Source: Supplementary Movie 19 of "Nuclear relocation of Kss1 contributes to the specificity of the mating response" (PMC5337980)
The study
The author uses time-lapse fluorescence microscopy of living budding yeast (Saccharomyces cerevisiae, W303 background) to study where the MAP kinase Kss1 is located in the cell and whether its location matters for the response to mating pheromone. A related kinase, Fus3, also acts in the mating pathway.

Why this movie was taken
It is one of four strains compared, with normal or modified Kss1, with or without Fus3. This strain lacks FUS3 (fus3∆) and carries Kss1 fused to mCherry with two added nuclear localization sequences (2xNLS-Kss1). Left panel: brightfield. Middle panel: red, 2xNLS-Kss1-mCherry. Right panel: yellow, qVenus expressed from the FIG1 promoter, a reporter of mating gene expression; brighter means more reporter protein. Alpha-factor pheromone (1 µM final, saturating) is added at time 0. The printed clock runs from -10 to +280 min; 30 frames, so about 10 min apart. 40X objective; no scale bar is visible in the frames shown.

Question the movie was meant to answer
How do the shape and division of these cells, the red Kss1 signal and the yellow reporter behave before and after pheromone is added?

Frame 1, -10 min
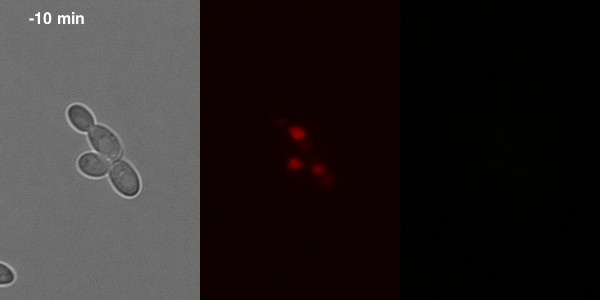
These are presumably *MATa* haploids, since they are to be treated with alpha-factor. In such cells, pheromone binds the receptor Ste2 and frees Gβγ, which recruits the scaffold Ste5 and drives the Ste11–Ste7 kinase cascade at the plasma membrane. Ste7 activates Fus3 and Kss1, which release Ste12 from repression to transcribe mating genes such as FIG1. Fus3 is also known to promote G1 arrest through Far1 and to support polarized growth into a mating projection. Here FUS3 is absent, so Kss1 must carry the MAPK signal, and the added NLSs bias it toward the nucleus. The experiment asks whether Kss1 held there can still receive a signal that starts at the membrane and deliver transcription, arrest and shaping.

Ten minutes before pheromone, the cells are in vegetative growth: smooth ovals, without projections, in a cluster of mothers and daughters or large buds. 2xNLS-Kss1-mCherry is concentrated in one compact spot in each of three cell bodies, as expected for nuclei, with little cytoplasmic signal. The uppermost, smaller body has only a faint patch, while its neighbour's bright spot lies near their junction; it is probably a bud awaiting nuclear division. Dimmer patches beside two nuclei may be vacuolar mCherry. The FIG1 reporter is barely above background, so nuclear Kss1 alone is not switching on this mating gene.

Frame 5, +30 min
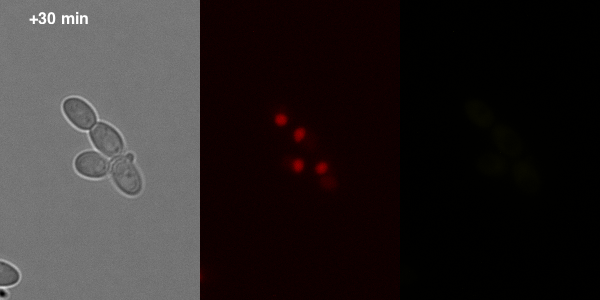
The upper mother-bud pair completes nuclear division across pheromone addition. At 0 min two 2xNLS-Kss1 spots sit on either side of the neck, and by +10 min they are well apart, one in each body. This supports the earlier reading of a bud awaiting its nucleus. Pheromone arrest acts at Start in G1, so a cell already in mitosis is expected to finish.

The lowest cell then puts out a small, round, narrow-necked outgrowth by +30 min, beside its neighbours. This is more likely a bud than a mating projection, and an axial site would suit a haploid. The cell may have passed Start before alpha-factor arrived, or lack of Fus3 may have weakened arrest; one early bud cannot decide.

FIG1-driven qVenus is now faintly visible in all four bodies, so mating transcription has probably begun, with a lag for synthesis and fluorophore maturation. Kss1 stays nuclear throughout, with no visible shift to cytoplasm or cortex.

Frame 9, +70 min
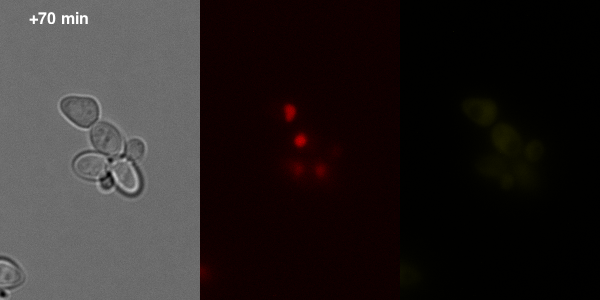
The lower pair keeps budding under saturating pheromone, while the upper pair grows without budding. The lowest cell's outgrowth expands into a round body on a narrow neck, supporting the bud reading. A second small outgrowth appears by +60 min between the two lower cells; it begins at the corner of the left cell, which is probably its parent. Buds normally emerge soon after Start, so this one argues for incomplete G1 arrest, as expected without Fus3.

The uppermost cell widens on its free side from about +50 into a blunt, lopsided shape, and its sister becomes rounder. Growth therefore continues; the blunt shape may be a broad, poorly focused projection. Roughly an hour since nuclear division is too short to prove arrest.

FIG1-driven qVenus rises about threefold over this interval and also fills the larger bud, so nuclear-biased Kss1 probably supports mating transcription. Kss1 remains nuclear and becomes about a third brighter in the well-focused upper nuclei than it was at +30, so the kinase is probably accumulating; its dimmer, blurred signal in the lower pair probably reflects their loss of focus.

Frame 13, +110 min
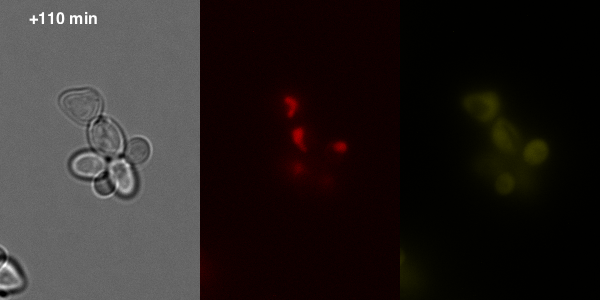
The lowest cell completes nuclear division under saturating alpha-factor, so pheromone has not stopped a cycle already past Start. At +80 min its 2xNLS-Kss1 stretches through the neck into the bud. By +90 min the bud holds a compact nucleus, while the mother's becomes hard to see, then reappears dimly at the far end, probably out of focus. The second, smaller bud also enlarges, but no Kss1 spot is evident in it yet.

The upper two cells enlarge without a clear bud for about 100 min since their division, which favours G1 arrest or delay, so Kss1 may partly replace Fus3 here. A dark notch where the sister meets the uppermost cell at +110 may be the start of a bud. Neither forms a sharp projection; the uppermost stays broad and angular. By +110 their nuclei are bent or lobed. Bilobed nuclei are known in pheromone-arrested yeast (PMC10298490), although vacuoles could also deform them: the uppermost nucleus lies against a large compartment that excludes qVenus.

FIG1-driven qVenus climbs steadily, including in both buds, so mating-gene output continues in dividing and undivided cells alike. Kss1 remains predominantly nuclear.

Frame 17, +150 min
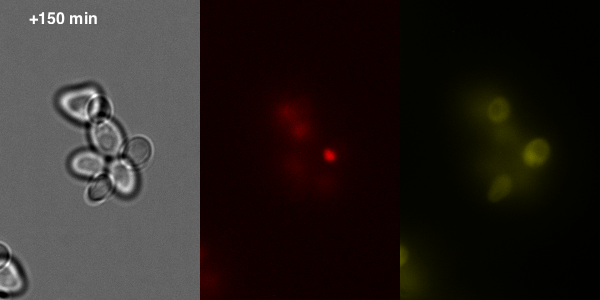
One of the upper pair also re-enters budding under saturating alpha-factor, so the earlier reading of arrest weakens to a delay for that cell. At +120 min a small round outgrowth is clear where the two cells meet, at the place marked by the notch at +110, and it expands steadily until it overlaps the uppermost cell. Its rounded, constricted form suits a bud rather than a mating projection. The sister is the likelier parent, because her 2xNLS-Kss1 nucleus compacts and shifts toward that end, perhaps preparing for division. This is about 110 min after their mitosis, so without Fus3 nuclear-biased Kss1 probably does not sustain arrest at Start in every cell. The uppermost cell still shows no bud of its own.

The second bud lengthens into an oval, suggesting polarized growth, but still shows no nucleus. The right-hand daughter enlarges without budding, its compact nucleus moving toward its mother.

FIG1-driven qVenus fills the new bud and rises at least 1.5-fold in the daughter, so mating output persists alongside division. In that sharply focused daughter Kss1 stays nuclear and its nuclear signal also grows about 1.5-fold, so the kinase accumulates rather than leaving; its blurring in the upper cells is probably defocus, not export.

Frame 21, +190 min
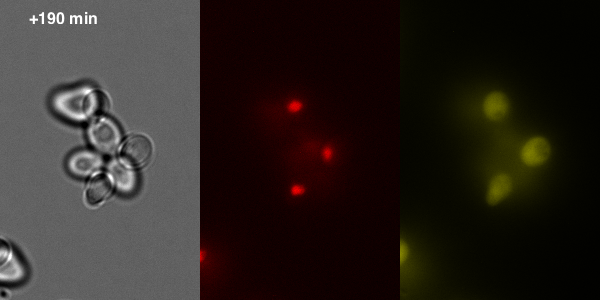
Both later buds now receive nuclei, so these cycles pass through mitosis under saturating alpha-factor. In the bud between the upper cells, a compact 2xNLS-Kss1 spot appears by +160 min, while the lower oval bud gains a dim spot at +160 that moves deeper and sharpens by +180. Both bud outlines were already sharp at +150, so refocusing alone is unlikely to explain their appearance. The mother nuclei are too blurred to show segregation directly.

The upper bud takes about 40 min from emergence to nuclear entry, the lower one about 100 min. With its elongated shape, that could reflect a G2/M delay linked to Kss1's filamentous-growth role, but this is a guess.

The right-hand daughter still has no visible bud roughly 100 min after receiving its nucleus, so G1 delay remains possible there. The uppermost cell broadens slightly without sharpening. FIG1-driven qVenus brightens in both buds, and Kss1 stays nuclear, so mating output continues alongside proliferation.

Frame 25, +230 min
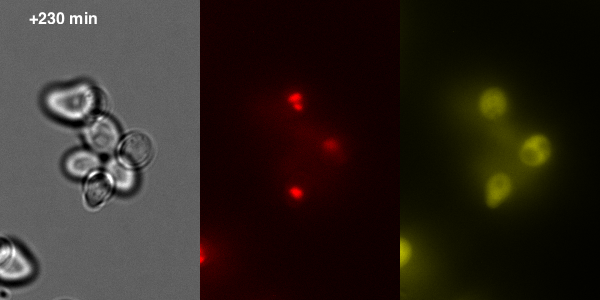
The cluster pauses visibly in division while growth and mating-gene output continue. No new bud appears by +230 min. The right-hand daughter remains round and unbudded about 140 min after receiving its nucleus, which strengthens the case for G1 delay there, though a bud beneath it could be missed. The uppermost cell has waited longer still: it keeps broadening bluntly and has shown no bud of its own for about 220 min since nuclear division, though it is badly out of focus. The two more recent daughters have been nucleated for only about 70 min, too short to call arrest. The lower daughter tapers slightly at its free end without a definite mating projection.

In the upper and lower daughters nuclear 2xNLS-Kss1 is now so bright that it reaches the top of the display, so further accumulation would be hidden. The upper daughter's nucleus repeatedly changes shape and by +230 is split into adjoining lobes. These lie within one body rather than across a neck, so deformation, perhaps by vacuoles, is likelier than mitosis. The right-hand daughter's nucleus blurs after +210: its peak halves while the cell's total Kss1 signal falls only by about a fifth, so movement in depth is likelier than loss of Kss1. Its enlarging dark compartments, probably vacuoles, exclude cytosolic qVenus, whose level rises only slightly.

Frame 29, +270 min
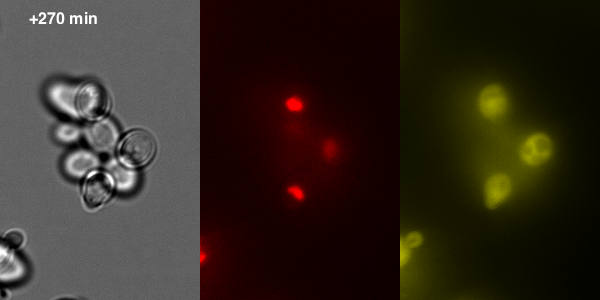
The visible pause ends as proliferation resumes under saturating alpha-factor. A small outgrowth appears beside the upper sister at +240 min and expands steadily into a rounded body by +270, so it is more likely a bud than a mating projection. The sister is its likeliest parent; if she also bore the previous bud, she re-entered the cycle about 80 min after that bud received its nucleus. A cell in the neighbouring cluster also buds by about +250, and qVenus fills that bud as it grows. Nuclear-biased Kss1 therefore does not impose lasting G1 arrest on all cells without Fus3.

The right-hand daughter still shows no bud about 180 min after receiving its nucleus, despite its size, so its delay is probably more than waiting to grow. The lower daughter stays tapered without forming a definite projection.

The upper daughter's lobed 2xNLS-Kss1 nucleus becomes one compact body by +260, while the lower daughter's is drawn into a rod at +250 and then shortens, supporting reversible deformation over mitosis. The right-hand daughter's dim nucleus persists, arguing against progressive Kss1 loss. FIG1-driven qVenus stays high and rises only about a tenth above its surroundings, suggesting that production only slightly exceeds dilution by growth.

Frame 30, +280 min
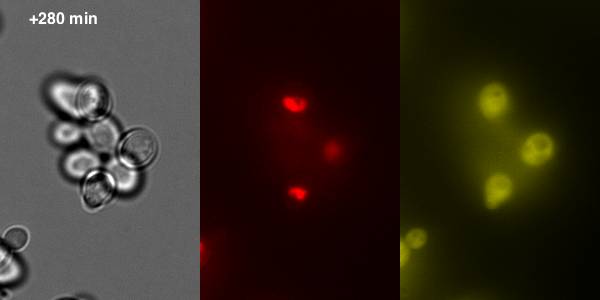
Proliferation continues to the end of the movie under saturating alpha-factor. In the neighbouring cluster, the bud swells quickly into a round body on a narrow base, as expected for a bud rather than a mating projection; it contains qVenus but no evident Kss1 nucleus yet. The bud beside the upper sister changes little. The right-hand daughter remains unbudded about 190 min after receiving its nucleus, and the uppermost cell shows no bud about 270 min after its division although its sister has probably budded twice, so delay varies between cells.

The upper daughter's 2xNLS-Kss1 nucleus becomes notched again, and the lower daughter's looks two-lobed. Both stay within one body, so reversible deformation, probably by vacuoles, remains likelier than division.

FIG1-driven qVenus holds roughly steady and Kss1 stays nuclear. Without Fus3, nuclear-biased Kss1 therefore appears compatible with mating transcription, but these cells show neither uniform arrest nor a clear mating projection. Losing Fus3 could itself explain those defects; only the matched fus3∆ strain with normal Kss1 can isolate the effect of location.

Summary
Alpha-factor acts through Ste2 and a kinase cascade that activates Fus3 and Kss1, which release Ste12 to transcribe mating genes such as FIG1. Without Fus3, these cells must rely on Kss1, here biased to the nucleus. At -10 min smooth oval cells hold Kss1 in compact nuclei with almost no FIG1 reporter, so nuclear Kss1 alone does not switch the gene on. One mother-bud pair completes nuclear division across pheromone addition. FIG1-driven qVenus is faint by +30 min, rises through about +230 and then climbs only slowly. Nuclear Kss1 itself brightens from about +50, and the best-focused nuclei reach the display ceiling by about +200, so the kinase accumulates in the nucleus without visible movement to cytoplasm or cortex. Meanwhile buds emerge by +30, +60, +110 to +120 and +240 min, with another in a neighbouring cluster by +250. The first three receive nuclei by about +90 min (first) and +160 min (the other two). Some division therefore continues under saturating pheromone, although individual cells pause for long periods. The uppermost cell grows broad and blunt, and no cell forms a definite mating projection.

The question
The movie answers most of it. Before pheromone, cells are oval, Kss1 is nuclear and the reporter is near background (-10). Afterward, Kss1 stays nuclear and strengthens, while FIG1 output rises (+30 to +230), then nearly levels. Cells enlarge and several bud and divide their nuclei (+80 to +90, +110 to +160, +240 to +280), so arrest is incomplete and shaping is poor. The companion movies help place this. With FUS3 present, 2xNLS-Kss1 cells (Movie 17) make narrow projections and reach brighter qVenus, so the poor shaping here goes with loss of Fus3; in other work, arrest and polarization through Far1 do not usually occur without Fus3 (PMC10393545). The matched fus3∆ strain with normal Kss1 (Movie 18) also keeps budding, but its qVenus rises later (from about +50 to +70) and its brightest cells stay at roughly half to two-thirds of the level here. Nuclear bias therefore probably strengthens transcription without restoring arrest or projections, though each movie holds few cells. Its Kss1 also brightens, so that rise does not depend on the added NLSs. The lower mothers lose focus from about +50 to +70 and the upper ones from about +120, which limits their measurement and could hide weak cytoplasmic Kss1.

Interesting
First, delay varies between cells: the uppermost cell shows no bud for about 270 min after division while its sister probably buds twice, and the right-hand daughter shows none for about 190 min. Differences in Far1 or Cln3 could explain this. I am moderately sure of the delays, but hidden buds are possible. Z-stacks with a Whi5 reporter in many lineages would test this.

Second, nuclei become lobed or rod-shaped and can round up again (uppermost, +70 to +110; daughters, +230 to +280) without crossing a neck. Bilobed nuclei are known in pheromone arrest (PMC10298490); vacuole contact or microtubule pulling could also deform them. The shape change is fairly certain, its cause is not; nuclear-envelope and vacuole markers, plus nocodazole, would help distinguish these.

Third, nuclear Kss1 accumulates in both fus3∆ strains far more than in the FUS3 strain of Movie 17. Fus3 might normally limit Kss1 level, but this is a guess; quantitative blots or an mCherry-tagged control protein would test it. The lower bud's slow passage, about 100 min from emergence to nuclear entry against 40 to 50 for another, might also reflect Kss1's filamentous programme, but rests on one bud.

